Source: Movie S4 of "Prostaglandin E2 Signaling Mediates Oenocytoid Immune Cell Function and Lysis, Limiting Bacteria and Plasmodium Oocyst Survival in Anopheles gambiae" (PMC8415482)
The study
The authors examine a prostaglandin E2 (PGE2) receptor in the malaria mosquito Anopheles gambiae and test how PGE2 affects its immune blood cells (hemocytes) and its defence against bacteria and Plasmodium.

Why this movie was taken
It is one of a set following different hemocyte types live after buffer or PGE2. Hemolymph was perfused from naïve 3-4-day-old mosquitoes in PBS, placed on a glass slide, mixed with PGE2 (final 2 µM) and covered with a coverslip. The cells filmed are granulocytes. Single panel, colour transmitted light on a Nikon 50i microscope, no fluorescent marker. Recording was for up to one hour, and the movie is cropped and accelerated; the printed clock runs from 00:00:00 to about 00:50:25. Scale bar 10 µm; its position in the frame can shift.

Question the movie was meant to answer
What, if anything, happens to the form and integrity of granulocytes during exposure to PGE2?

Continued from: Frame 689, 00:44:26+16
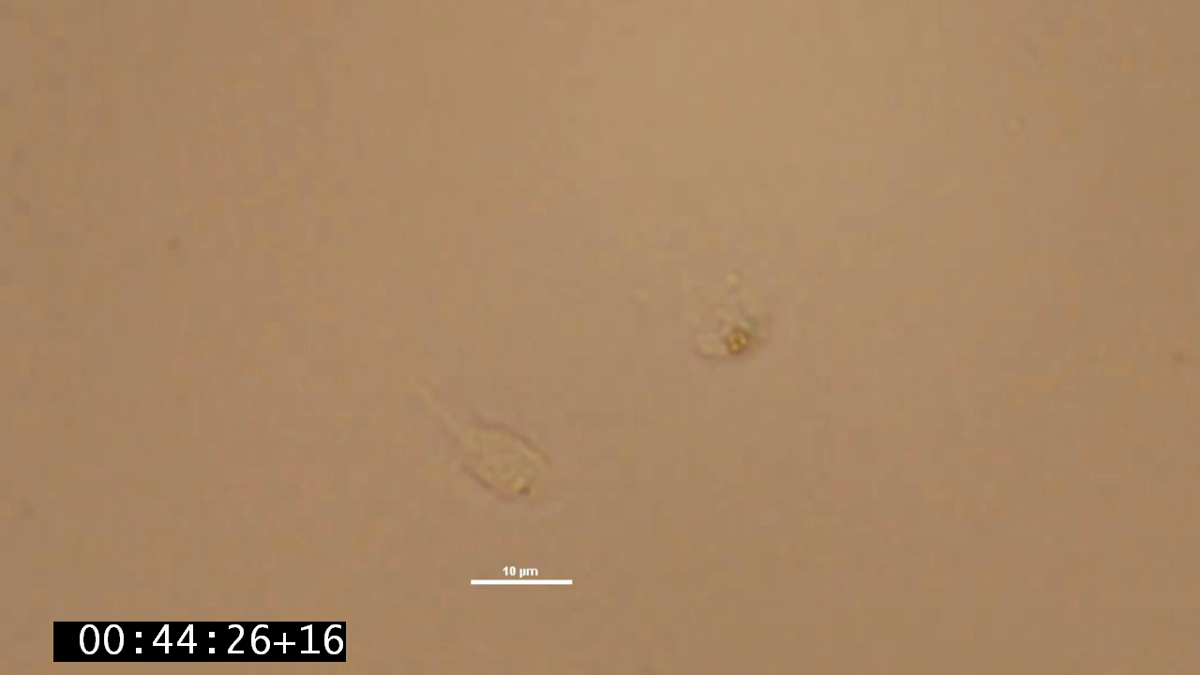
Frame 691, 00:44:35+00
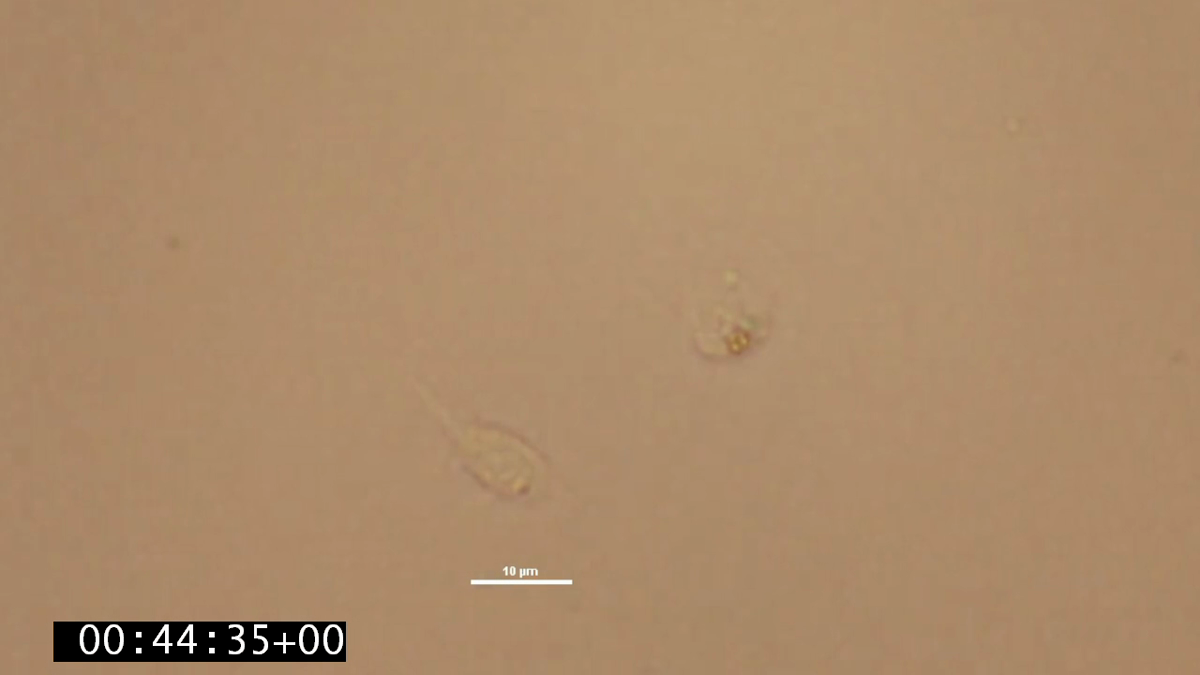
Neither granulocyte visibly changes its form or integrity over these eight seconds. The spindle-shaped cell keeps its process on the same line and reaching about as far, so its attachment to the glass probably persists. The process now meets the body through a softer shoulder as the field brightens, so the sharp junction at 44:26 was probably optical and not cytoplasm draining back into the body. The granule at the blunt pole stays inside. A very faint streak just beyond that pole could be thin lamella or a fine process, but it is too close to background to count as new protrusion.

In the broader granulocyte, the lobe beside the pigmented cluster looks rounded again and more of the cell's outline is visible, which supports a focus effect for its earlier flattening. The cluster and far-side granule hold their spacing. There is still no visible lysis or granule release under PGE2.

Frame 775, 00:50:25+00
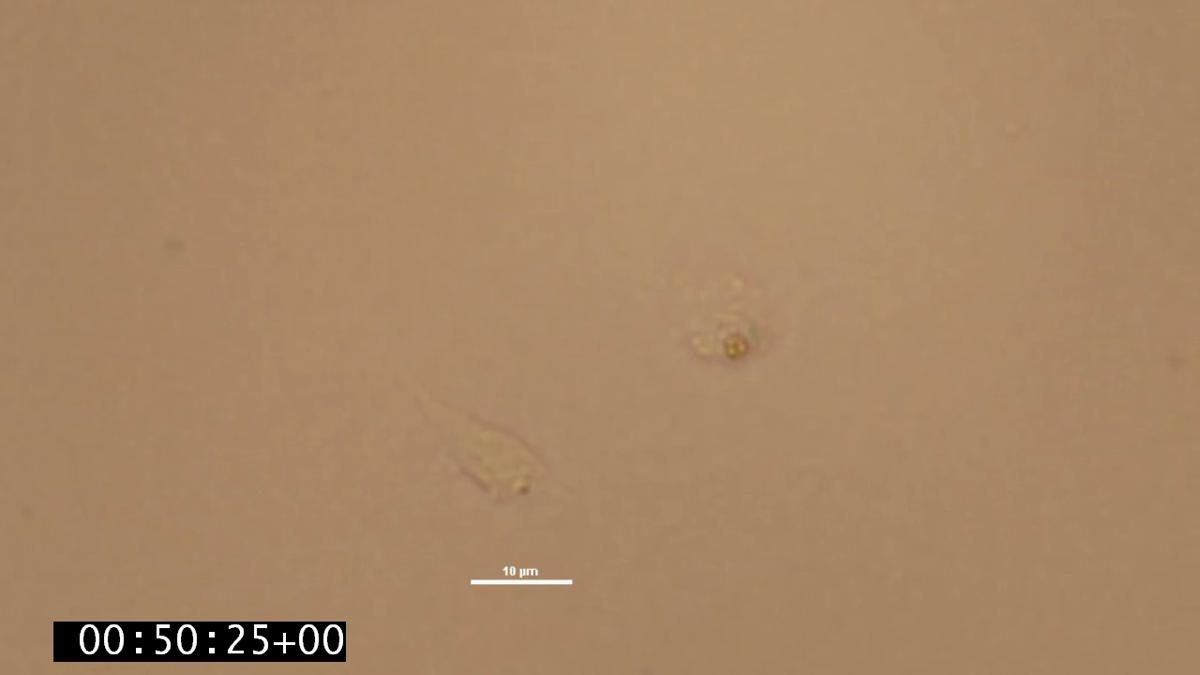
Both granulocytes remain attached and whole through the end of the recording, so PGE2 causes no visible lysis or clear granule release in these two cells within 50 minutes. The spindle-shaped cell keeps its process on the same line and reaching about as far, so its adhesion probably persists. Its base is again a broad, smooth taper, about 3 µm wide 2 µm out from the body against under 2 µm in the first ten minutes. Cytoplasm has probably entered the base over that time, although focus changes its look from moment to moment. The granule at the blunt pole stays inside.

In the broader granulocyte, the smooth rounded margin away from the pigmented cluster reappears around 49:26, so the lamella was still there. The contents turn a little further: the line from the far-side granule to the cluster by about 5 degrees, and the second inclusion beside the cluster by about 10. The cluster still shows separate granules and keeps its size, about 2 µm across.

The lasting changes, mainly early process extension with loss of the opposite wisps, a broader process base and turning of the broader cell's contents, could come from glass contact alone. In the matching buffer-only movie a granulocyte also spreads and flattens without lysis.

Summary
Granulocytes are phagocytic blood cells that typically hold surfaces through integrins and reshape with actin. At clock zero, both cells are already attached and grainy. The spindle-shaped cell extends one process by about 5 µm, mostly between 0:30 and 1:15, probably by actin assembly with new adhesion, and keeps it on the same line to 50:25. Fine wisps at its opposite pole disappear within the same minute, leaving a one-sided cell. The base of the process broadens from under 2 µm in the first ten minutes to about 3 µm by 24-31 minutes, perhaps as cytoplasm enters it. The broader cell looks rounder by 06:15, probably flattening through a thin lamella, and its far side is paler by 17:13. Its contents then turn slowly: the line from its far-side granule to its pigmented cluster rotates by about 45 degrees over the recording, mostly after 23 minutes. Most other changes, including the near-disappearance at 18:53, reversed with focus. Neither cell visibly lyses. PGE2 could act through its receptor on adhesion or the cytoskeleton, but the movie shows no signalling.

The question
The movie answers this partly. Its opening title names the treatment as 2 µM PGE2. For integrity, the answer is clear for these two cells: at 00:00, 10:16, 22:55, 30:25 and 50:25 both are still attached, with internal granules and no visible rupture or content release. Rupture would have been recognisable: in the companion movie of an oenocytoid in 2 µM PGE2, the cell loses its refractile contents to leave a pale ghost within a minute, at about 46 minutes on its clock. Subtle secretion or membrane leakage would be missed. For form, changes are modest: early process extension with loss of the opposite wisps, a broader process base, probable flattening and turning of contents. Whether PGE2 caused them is unanswered. In the buffer-only companion movie a granulocyte also stays whole while it spreads and flattens, and regular granulocytes of this mosquito spread on glass within an hour without added PGE2 (PMC9545522). There is no pre-treatment view, and one field per treatment is too few.

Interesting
1. The broader cell's contents turn. Between 22:55 and 30:25 the far-side granule moves about 2.4 µm over the glass; between 30:25 and 50:25 the pigmented cluster moves about 1.6 µm, and a second inclusion swings around it. The spindle-shaped cell shows no comparable steady turn. Cytoplasmic flow or slow rotation of the cell's thick part could do this. I am fairly confident of the turning, less of the cause. Tracking with a microtubule dye and an actin dye, with and without nocodazole or latrunculin, would test it.

2. The spindle-shaped cell gains a lasting process as it loses its opposite wisps, within the same minute, yet its body does not migrate. Polarity without movement suggests strong adhesion or a missing directional cue. I am fairly confident of the shape change, but not of PGE2's role. Live actin imaging in buffer, uniform PGE2 and a PGE2 gradient, with receptor knockdown, would separate these.

3. The spindle-shaped cell keeps about two-thirds of its initial contrast, whereas the granulocyte in the buffer-only movie spreads so thin that it keeps only about a third. PGE2 might restrain spreading, but starting shape, focus or cell subtype could equally explain it, so confidence is low. Measuring spread area in many cells per treatment would test it.

